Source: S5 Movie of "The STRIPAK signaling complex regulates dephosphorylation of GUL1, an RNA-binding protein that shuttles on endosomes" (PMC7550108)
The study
The authors compare protein phosphorylation in wild type and in mutants lacking subunits of the STRIPAK signaling complex, then examine one candidate target, GUL1, using mutants and live fluorescence imaging of its location in hyphae.

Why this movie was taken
It belongs to a set made to compare GUL1-GFP, with and without the microtubule inhibitor benomyl, with endosome markers. Here a wild-type strain expresses GFP-Rab7, used by the authors as an established marker of late endosomes; GFP-Rab5, for early endosomes, is filmed separately. No inhibitor is mentioned for this movie. There is one greyscale panel, labelled GFP-Rab7, showing GFP fluorescence in a hypha (brighter means more GFP signal). It was taken by laser-based epifluorescence with a 63x objective, 150 ms exposure, 150 frames; the printed clock, in seconds, runs from 00.000 to 22.354, so about 0.15 s per frame. Playback is 6 frames/s. Scale bar 10 µm.

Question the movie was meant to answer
How do GFP-Rab7 signals behave over time within the hypha, and do any of them change position?

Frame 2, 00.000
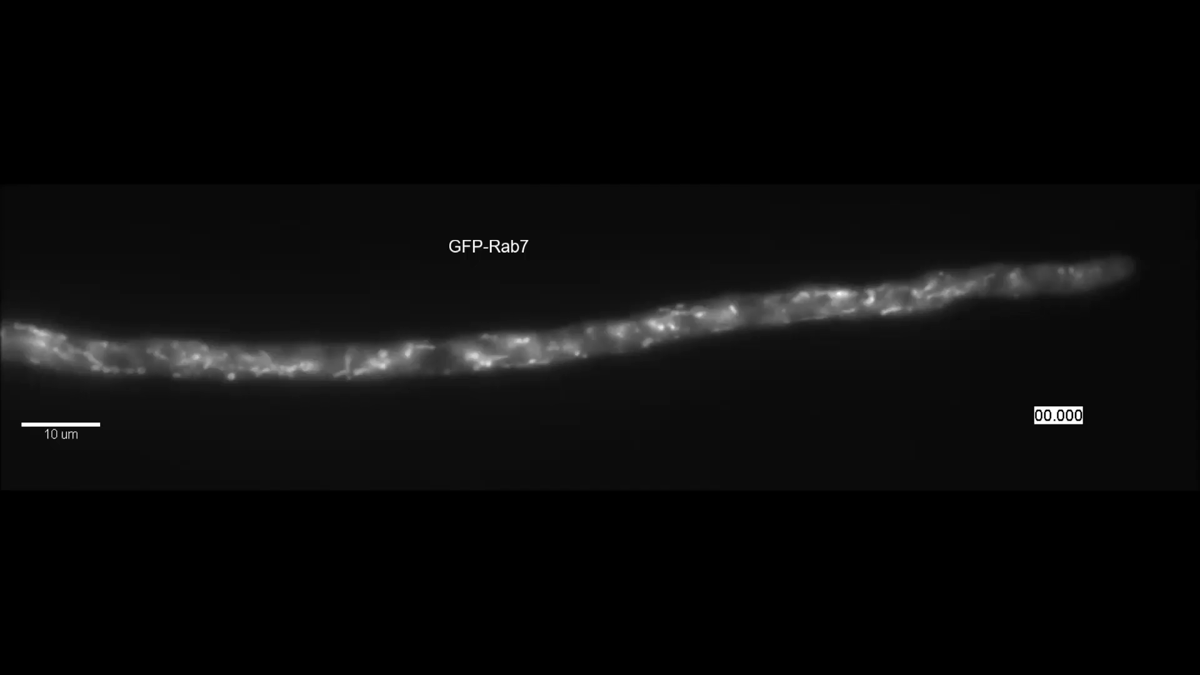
This hypha is a tip-growing tube of cytoplasm about 5 µm wide, and its endomembranes must work over a long distance: more than 100 µm lies in view behind the rounded apex. Endocytosed cargo first enters Rab5-positive early endosomes, which in other filamentous fungi are carried along microtubules in both directions by kinesin-3 and dynein. As endosomes mature, Rab7 replaces Rab5 and directs fusion with the vacuole. Rab7 cycles between a membrane-anchored GTP form and a soluble GDP form, so GFP-Rab7 should mark late endosomes, probably vacuolar membranes too, over a cytosolic haze. The movie asks which of these compartments travel and which stay put, as a reference for judging GUL1-GFP movement.

At the start, Rab7 sits on a varied, crowded set of membranes: isolated round puncta, short rods, and elongated or branched clusters, many along the cell periphery. In the close-up, a lone round body near the cell edge contrasts with joined, tubule-like elements, which I suspect are vacuolar. Rab7 membranes become sparse and faint over roughly the last 15 µm before the apex, consistent with degradative compartments lying behind the growth zone. Darker rounded gaps are probably nuclei or other organelles that exclude the signal. One frame cannot show motility.

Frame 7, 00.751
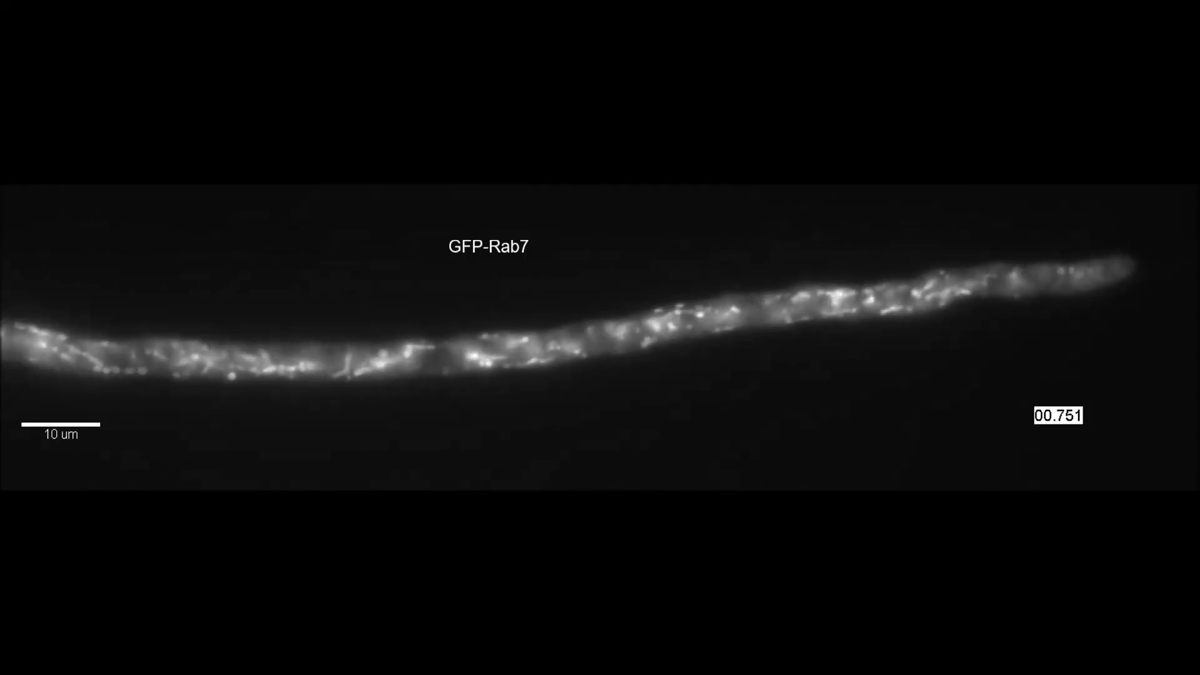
Over these first 0.75 s most Rab7 compartments hold their place, while some membranes change shape locally. In other fungi, fast early endosomes run at about 2-3 µm/s and would cover roughly 2 µm in this time. Here the lone round body at the cell edge, the peripheral rod and the hooked element behind the subapical zone barely shift, so they are probably tethered or too large and interconnected to be hauled quickly.

The clearest change is in the bright subapical cluster, which extends an arm across the hypha over successive frames and becomes T-shaped. This suggests a flexible vacuolar or late-endosomal membrane being pulled or pushed, though a tubule tilting into focus would look similar. Farther back, a short rod tilts, and small puncta form a clearer row along the cortex, perhaps by short-range movement; their individual paths are unclear. The apex shows no measurable advance, as expected for so short an interval.

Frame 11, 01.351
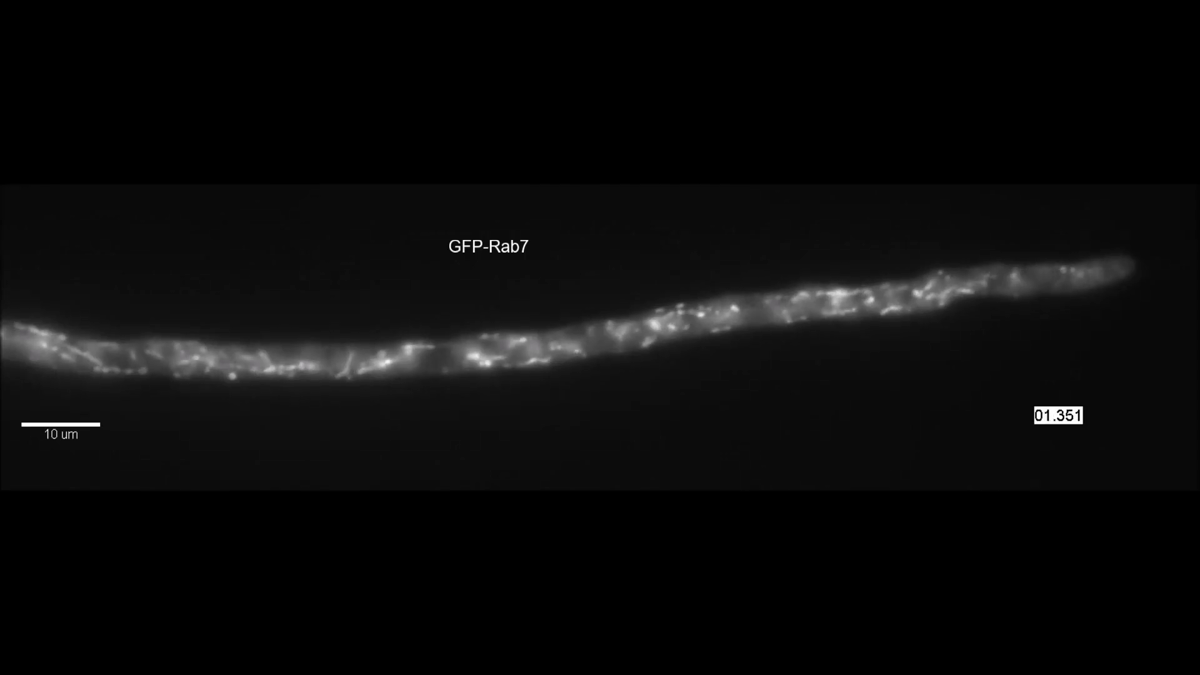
Over these 0.6 s the Rab7 compartments rearrange locally, and none can be followed over a long run. In the region flanking the dark gap, the straight tubule at the gap's edge keeps its length and position while the round lobe hanging from its base dims and draws closer to it. On the neighbouring oblique cluster, the brightest spot shifts about 0.7 µm toward the apex, mostly between 1.05 and 1.35 s. That could be a small late endosome sliding along a larger membrane, or Rab7-rich membrane redistributing within it; a slight focus change could produce either impression.

The paired puncta and bright body across the gap stay together, suggesting they are docked or tethered, possibly as part of a vacuolar cluster. The T-shaped subapical membrane also persists, so its new arm was not momentary flicker. Farther back, the puncta of the cortical row keep their places, with only the most basal one dimming, so these look docked at the cortex rather than passing along it.

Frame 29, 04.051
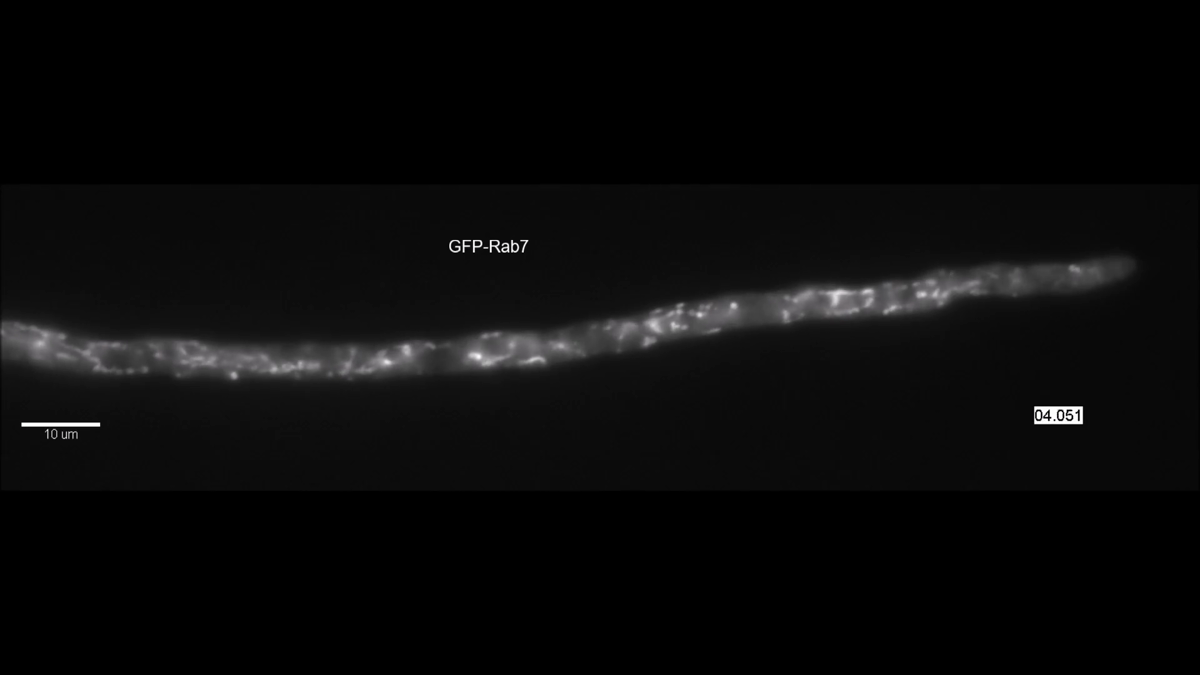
Most Rab7 membranes remain anchored while thin tubules flex, but a few small bodies change place. The tilted rod on the cell's lower flank, about 3 µm long, keeps its foot near the cortex but bends into a kinked shape by about 2.7 s, then fades and ends with a small knob at its inner end. Its bright neighbour toward the apex stays in place, so drift of the whole hypha does not explain the change. The rod is probably a flexible late-endosomal or vacuolar tubule pulled by motors or buffeted by cytoplasm, partly leaving focus. A small punctum becomes distinct beside its foot by about 2.25 s and stays there; it may have pinched off or come into focus.

In the otherwise Rab7-poor zone about 8-9 µm behind the apex, the basal one of two puncta creeps about 1.3 µm toward the tip and closes on its partner, at roughly 0.5 µm/s, slower than a typical motor run. In the dim gap, a lone cortical punctum vanishes just after 3.0 s and a similar one appears about 2 µm nearer the base at 3.6 s, another 1.3 µm along by 4.05 s. If this is one object it moves basally at about 3 µm/s, a motor-like pace; its brief disappearance means two objects cannot be excluded. Local remodelling still dominates.

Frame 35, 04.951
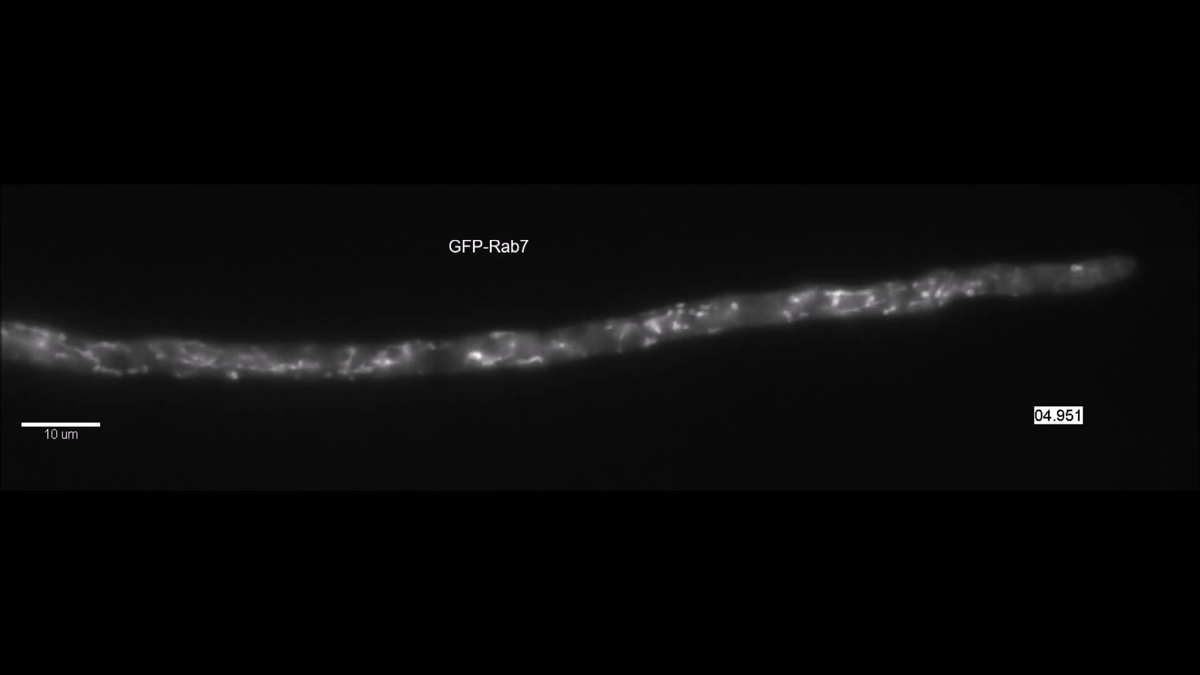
Rab7 membranes are still remodelling in place, most clearly in a crowded stretch far behind the apex. A beaded chain about 6 µm long first shows separate bright spots, one end appearing briefly loop-like. Within about 0.5 s it becomes a narrower, more continuous strand, while the oblique link joining it to the neighbouring meshwork fades. The chain keeps its place, so its beads are more likely swellings or docked late endosomes on a shared vacuolar tubule than carriers in transit. Tension from motors or cytoplasmic movement could straighten such a tubule; rotation within the focal depth could look the same.

The lone round body at the nearby cortex neither moves nor changes shape, which argues against whole-hypha drift and supports tethering. A small punctum about 7 µm behind the tip also persists, so the subapex is Rab7-poor rather than Rab7-free. I can follow no long-distance run in this 0.9 s.

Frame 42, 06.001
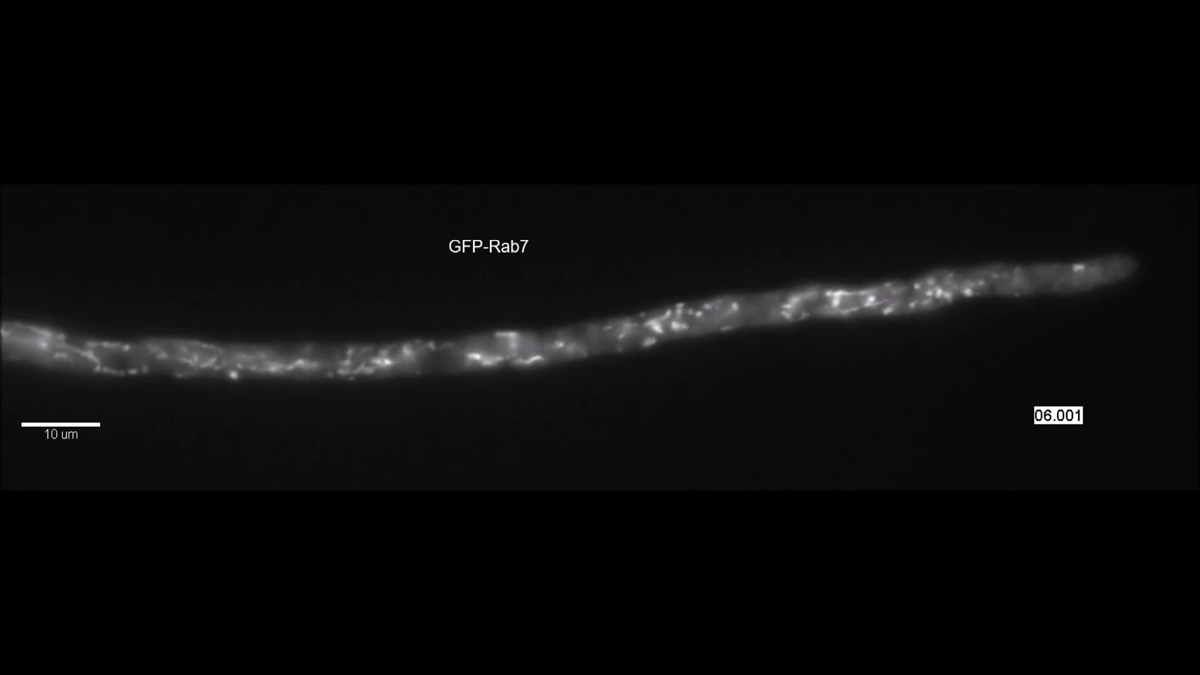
Rab7 membranes stay anchored as a scaffold while a thin tubule attached to it extends. In the subapical zone, the T-shaped membrane, the bright body facing it and the lower strand outline a rounded area, perhaps a large vacuole or an excluded nucleus. The T and the bright body hold their positions, but by about 5.55 s the strand's free end reaches roughly 1-1.5 µm farther toward the apex, passing the body, and then stays out. A motor pulling on a late-endosomal or vacuolar tubule could do this, as could a strand tilting into focus.

Just apical to it, oblique rods break up into separate bright spots by about 5.7 s, and a thin tubule near the cortex becomes beaded. This may be Rab7 membrane gathering into swellings, or fission; the images cannot distinguish these. The docked pair at the cortex between these regions barely moves, so the whole hypha has not drifted. Farther back, a short rod at the lower cortex moves as a whole, about 1.4 µm toward the apex between about 5.3 and 6.0 s. Its roughly 2 µm/s suits a microtubule motor, though the run is short, so both tubule extension and brief displacement now occur.

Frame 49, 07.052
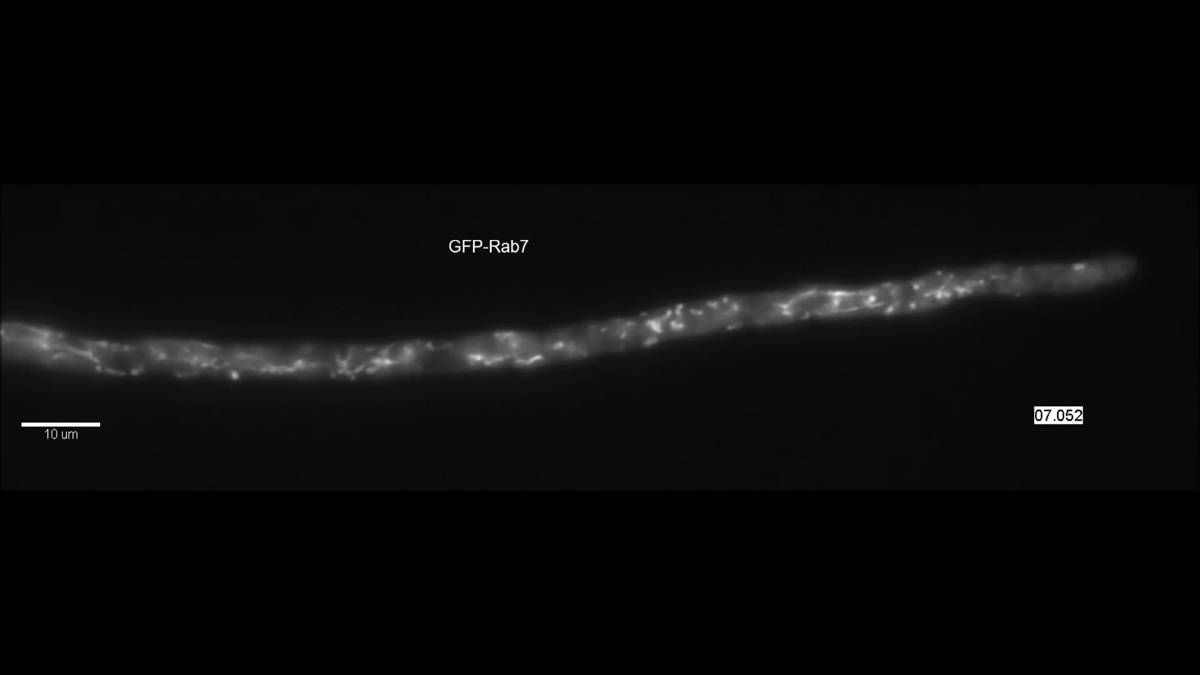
Rab7 membranes around the lone cortical body are still changing shape while anchored. In the meshwork on the apical side of the beaded chain, an upright tubule first projects alone from the base. Between about 6.75 and 6.9 s a second arm, roughly 1 µm long, appears beside it, making a Y and then an X-like branch point by 7.05 s. If that arm grew out entirely in this time it would exceed the 2-3 µm/s typical of fast endosome motors, so an existing tubule more probably swung into focus or split away from its neighbour. True branching by fusion remains possible.

The chain narrows again but stays in place, which supports a flexible, tethered tubule rather than a file of travelling endosomes. The round body stays put as the meshwork changes, arguing against hypha drift. I still see no traceable long run, so these late-endosomal or vacuolar membranes mainly move by local flexing.

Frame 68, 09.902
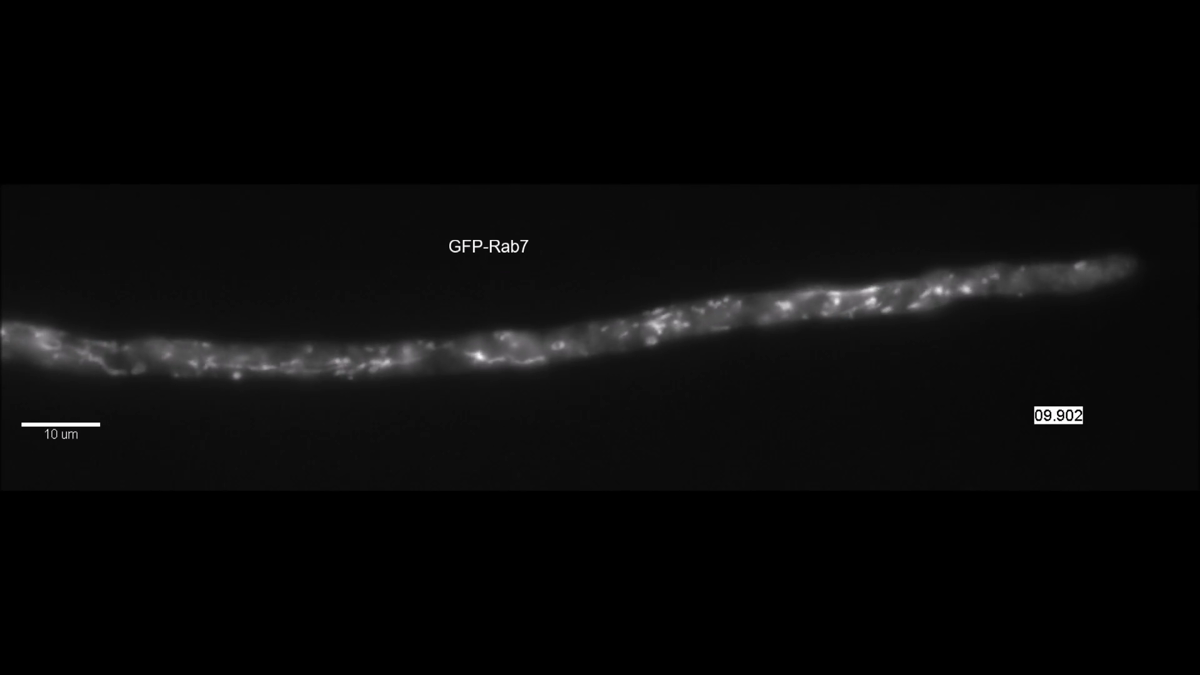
The branched Rab7 membrane on the apical side of the beaded chain is folding back toward its hub. Its two projecting arms are longest at about 7-7.5 s and shorten to stubs by about 8.5 s, losing roughly 1 µm. By 9.9 s the X has become a compact group of bright beads. Retraction of tubules into a shared late-endosomal or vacuolar body would explain this, as would arms tilting out of focus. The punctum at the cortex just beneath barely moves, so the hub probably remains tethered.

By about 8.55 s a thin, faint strand several micrometres long also appears across the formerly dim gap between the chain and the hub, and it persists. It is probably a narrow Rab7-bearing tubule that extended or came into focus; the frames do not prove a fused connection. Meanwhile the chain thins, and its upturned end looks partly separated by 9.9 s. This supports continuing network remodelling, still without a traceable long-distance run.

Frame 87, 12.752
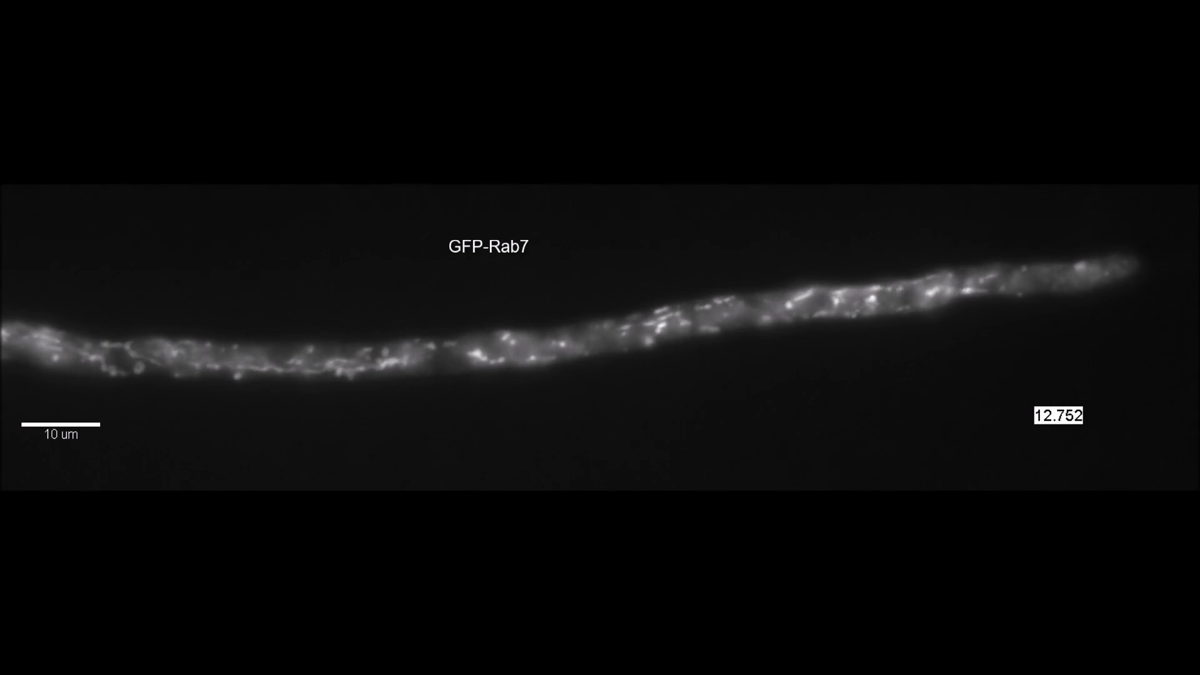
Rab7 membranes in the subapical zone keep their anchors while one tubule beside them runs out toward the apex. Along the upper cortex, a strand starting at the T-shaped membrane sends its free end past the dim stretch ahead of it, advancing about 6 µm by 12.75 s. The end moves step by step at about 2 µm/s, which fits a microtubule motor pulling a thin late-endosomal or vacuolar tubule better than a strand tilting into focus all at once. By about 12.3 s the part left behind it has become separate puncta, through beading, fission or partial loss of focus.

Just apical to the dim stretch, an oblique element first links a lower and an upper bright end. The link weakens, and the lower end fades between about 11.3 and 12.3 s, while the upper end remains as a bright, elongated body; retraction or tilting would explain this. The T loses much of its crossbar, yet its core and the facing bright body barely move, arguing against hypha drift. Far behind the tip, the beaded chain and the strand beside it now read as one thin line over 10 µm long from about 11.4 s, either a continuous vacuolar tubule or closely docked pieces.

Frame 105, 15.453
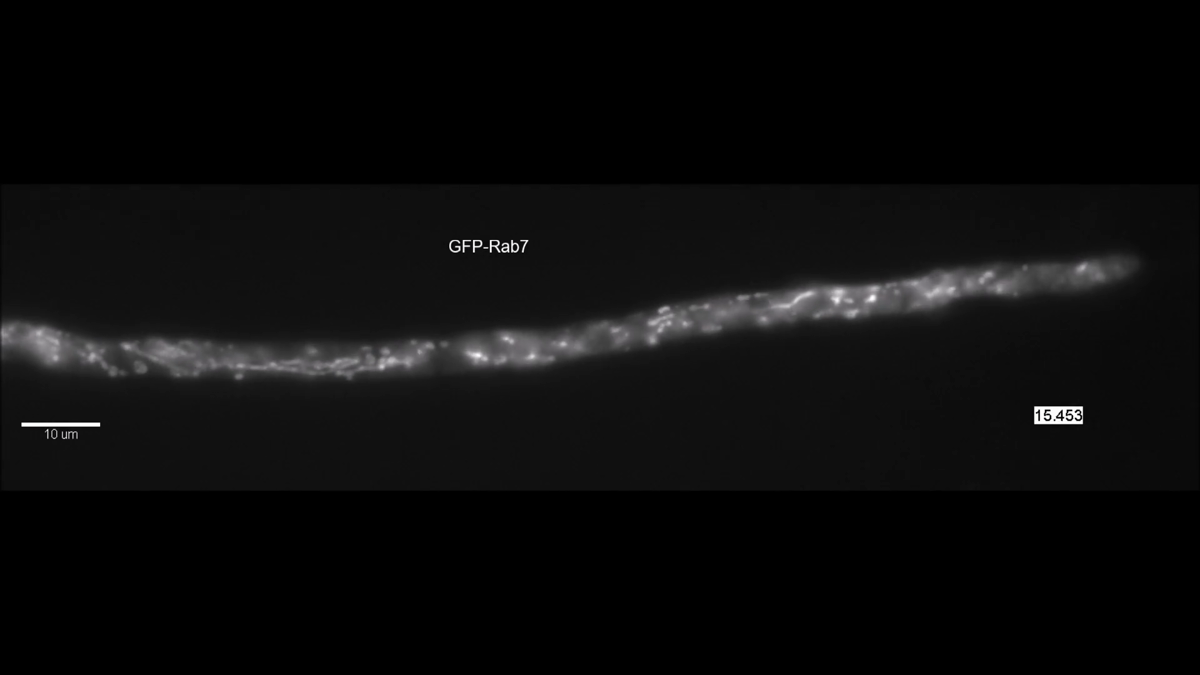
Rab7 compartments now make clear directed movements over several micrometres, all toward the apex, against a background that mostly stays in place. Along the upper cortex, two short Rab7 bodies lying one behind the other set off at about 13.5 s and travel together, covering about 3 µm by 15.45 s at roughly 1.8 µm/s. Membranes on the opposite cortex do not shift with them, so this is not drift or bulk flow of the whole cytoplasm. Their steady shared pace suits late endosomes, or two swellings on one tubule, hauled along a microtubule.

At the subapical lower cortex, a short rod leaves its place at about 13.7 s, crosses the dim stretch and reaches the neighbouring elongated cluster by about 15.0 s, 2-2.5 µm away at about 2 µm/s. It can be followed in every frame, so it is one object docking or perhaps fusing there. Closer to the tip, a bright body puts out a tubule about 3 µm long from 12.75 s; its bright mass then moves along this tubule between about 13.2 and 14.5 s and fades into a punctum at the far end. This looks like Rab7 membrane passing from one anchored site to another, although the images do not prove fusion. The speeds point to motors, but no inhibitor tests that here.

